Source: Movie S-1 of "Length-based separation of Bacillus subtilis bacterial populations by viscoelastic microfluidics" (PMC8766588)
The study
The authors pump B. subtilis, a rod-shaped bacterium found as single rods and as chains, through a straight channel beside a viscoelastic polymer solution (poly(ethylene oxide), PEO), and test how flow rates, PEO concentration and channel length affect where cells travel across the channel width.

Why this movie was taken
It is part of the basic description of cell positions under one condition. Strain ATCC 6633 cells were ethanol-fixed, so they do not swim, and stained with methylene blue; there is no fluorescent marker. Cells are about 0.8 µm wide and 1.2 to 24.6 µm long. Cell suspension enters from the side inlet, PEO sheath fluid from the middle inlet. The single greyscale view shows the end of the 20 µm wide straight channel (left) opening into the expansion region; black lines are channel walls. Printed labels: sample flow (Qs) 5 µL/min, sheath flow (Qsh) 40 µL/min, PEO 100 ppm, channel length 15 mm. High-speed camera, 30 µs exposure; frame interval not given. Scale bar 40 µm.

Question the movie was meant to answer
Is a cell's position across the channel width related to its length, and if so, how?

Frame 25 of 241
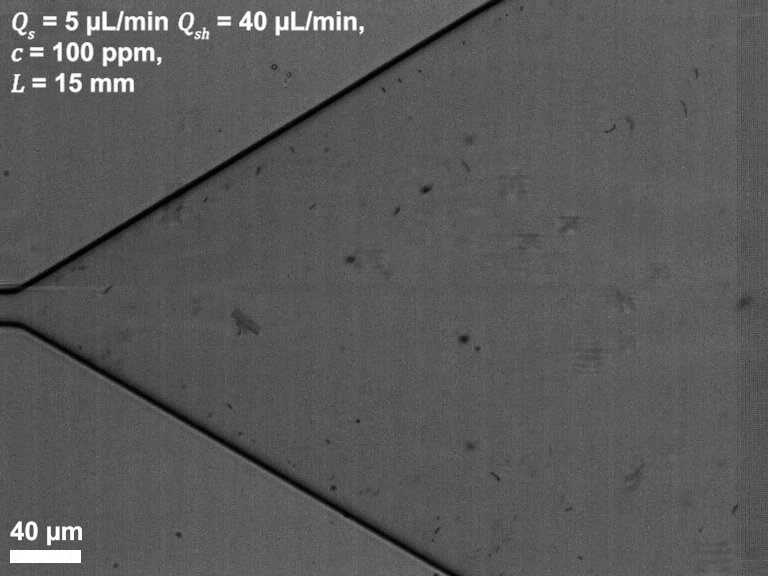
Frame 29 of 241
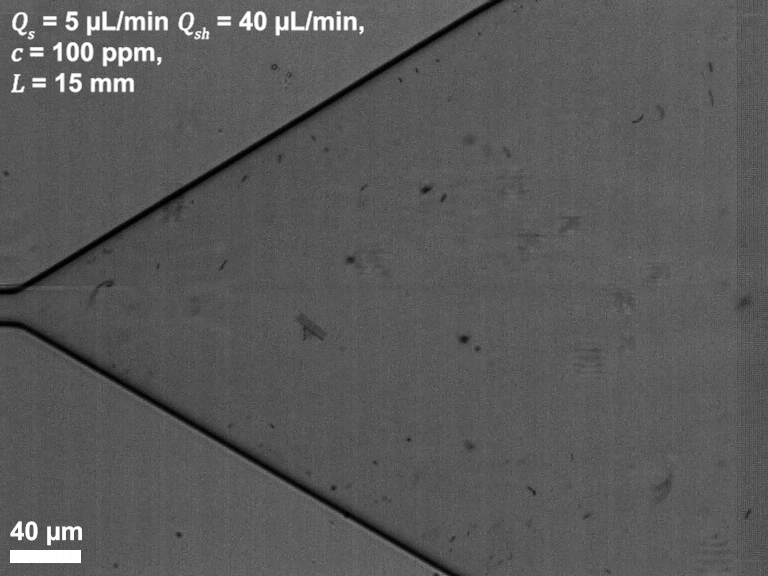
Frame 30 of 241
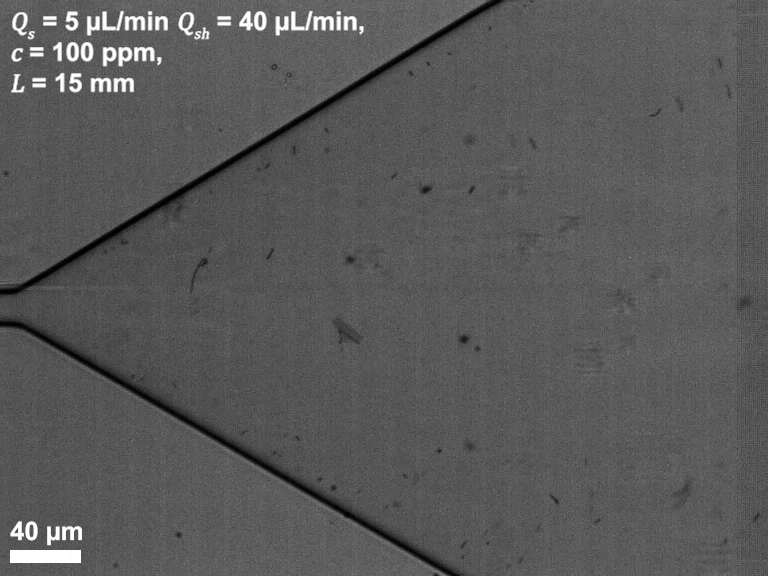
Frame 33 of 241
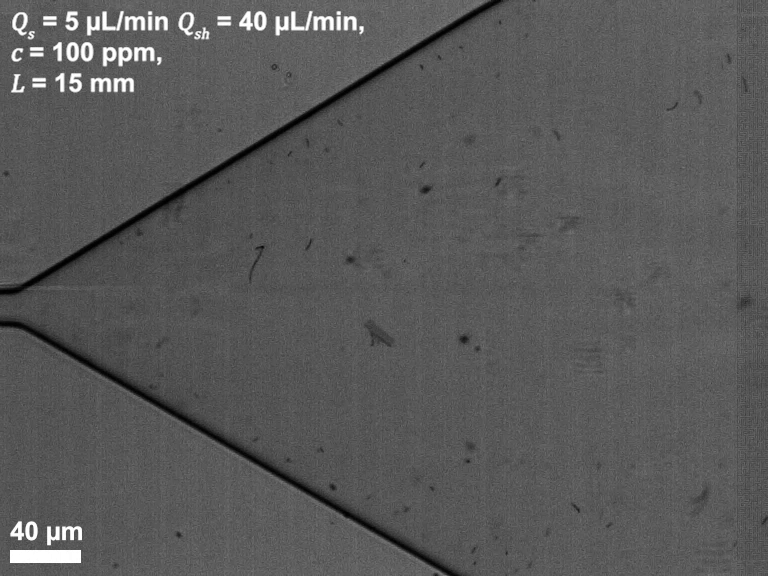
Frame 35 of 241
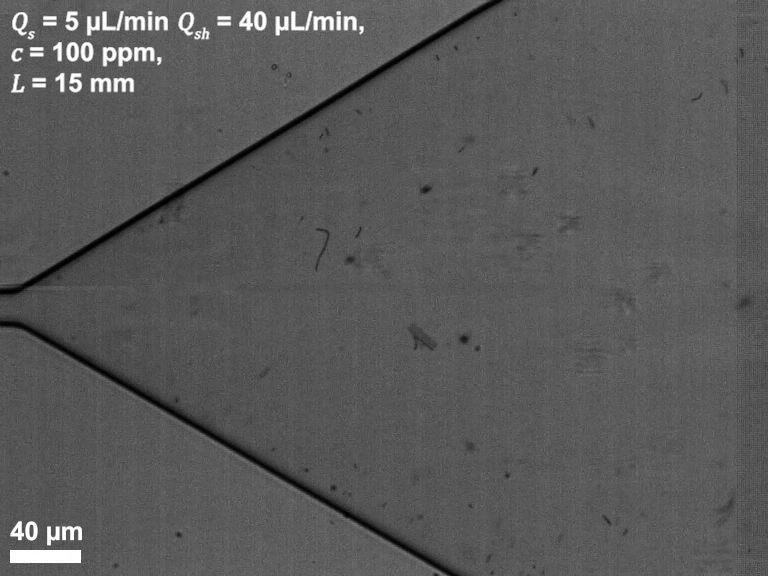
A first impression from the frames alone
Longer cell bodies leave nearer the centreline, as a statistical trend. Frames: compact cells and short rods crowd the walls. At frame 241, bodies of about 16-17, 10-11 and 4-5 µm lie at about 0.15, 0.26 and 0.38 of the way to the wall. The track measurements in the summary give medians of about 0.8 at 3-4.5 µm, 0.5 at 6-8 µm and 0.4 at 8-11 µm. The cells are fixed, so swimming cannot sort them. Known: elastic stress in other viscoelastic flows drives larger particles inward. Inference: uncut chains migrate farther than single rods during the 15 mm upstream, out of view. The trend is loose, with several clear exceptions.

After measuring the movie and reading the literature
Longer bacteria leave nearer the channel centre
Dead, non-swimming Bacillus rods and chains leave a narrow channel loosely sorted by length, short ones mostly near the walls and long ones nearer the middle, which is what the paper set out to show.

The bacteria here are dead and stained, so sorting across the channel must come from the flow. The first reader saw longer bodies leaving nearer the centreline. That is real, and it is the paper's own result.

Of 136 tracks shorter than 5 µm, 122 lay in the wall-side half of each side of the expansion. All 5 tracks longer than 10 µm, probably 4 bodies, lay in the inner half. Bodies of 5-10 µm were split, 30 outer and 23 inner. Over 194 in-focus tracks the correlation of distance from the centreline with length was -0.59 (95% -0.68 to -0.48), with 0 of 2000 shuffles as strong. Both sides and both halves of the movie agree. The frame-241 trio lies at 0.18, 0.29 and 0.42 of the way to the wall.

Several results limit this. Above 8 µm the trend is not significant (n=12), and in Movie S-3 there is none above 4 µm. Eight bodies over 5 µm lie near the walls, at least five of them clear rods.

Artefacts do not explain it. Synthetic rods placed at wall and centre were found 24 of 24 times in every setting, with the same 0.5-1.2 µm length error. Far downstream, where motion is slower, the correlation is unchanged and many bodies lie across the flow. Both other movies repeat the overall trend (-0.73, n=38; -0.67, n=59), though they share its flow condition and are not controls.

The cause is untested here. Positions shift only about 0.03 along the expansion, so sorting happened upstream, as the reader inferred. The reader credits elastic stress with moving larger bodies inward. The authors say instead that inertial lift moves cells inward while elastic force at the boundary between cell suspension and polymer pushes back, so that short cells are caught. Their text says polymer in both streams gives no clear separation and no polymer reduces it. I could read only the captions of those control figures. Steric exclusion of tumbling rods may help, but 13 of 58 bodies over 5 µm lie outside its limit.

The paper cites this movie for the claim and plots it in Fig. 2b, with tests in Figs 3-6. The nearest other paper opened sorts near-round bodies by size across such a boundary. One caution remains: here 5-10 µm bodies average 0.51-0.57 with wide scatter, against about 0.37 in Fig. 2b. My choices may account for part. Ordinary, correct, already published.

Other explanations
1. Motion blur or projection lengthening central bodies: 2%. Against: unchanged far downstream, many bodies lie across the flow, width does not grow.
2. Focus, contrast, detection or repeat counting: 3%. Against: contrast-partial -0.59, injected rods found 24/24 at all positions with the same length error, unfiltered -0.53. For: some tracks are still counted twice, and out-of-focus bodies were not simulated.
3. Steric exclusion of tumbling rods (centre kept L/2 from the wall) as main cause: 10%. For: long bodies lie at a distance of that order. Against: 13 of 58 bodies over 5 µm and 9 of 39 over 6 µm lie outside the limit (assumes expansion position maps linearly to channel position), and the paper's single-fluid controls differ with the same geometry. Could contribute.
4. Sorting already present at the inlet: 3%. Against: Fig. 1b. Not testable in the movies.
5. Sorting by the expansion itself: 3%. Against: drift about 0.03 (median of 57 long tracks).

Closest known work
PMC8766588 (source; opened): same movie, condition and conclusion; nothing is left as new except a looser spread in my counts.
PMC10803301 (opened, passages; 2024, later than the source): nearest other. Larger bodies (platelets, beads) cross a Newtonian/viscoelastic boundary, smaller bacteria stay; size of near-round bodies, not length within one species.
PMC8433399 (review; opened, passages): peanut-shaped particles move closer to the sidewall than spheres in elasto-inertial pinched flow, i.e. shape sorting with a different sense.
PMC5210221 (abstract only): larger blood cells migrate into non-Newtonian fluid, bacteria stay.
Yuan et al. on Anabaena: seen only as a citation in the source; two searches did not return it.

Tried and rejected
Motion blur, contrast and detection bias, repeat counts (approximate), sorting by the expansion, pure steric exclusion. A continuous length law in all movies: not supported above 4 µm in S-3. Five further bodies over 10 µm fail the width filter: one is the large dark clump near frames 54-72 (137 µm2); two tracks at 0.30 and 0.34 (frames 35-77) match the long chain seen at frames 29-76; the other two, at 0.43 and 0.47, are wide bodies whose nature I did not settle. All five lie in the inner half, so leaving them out does not create the trend.

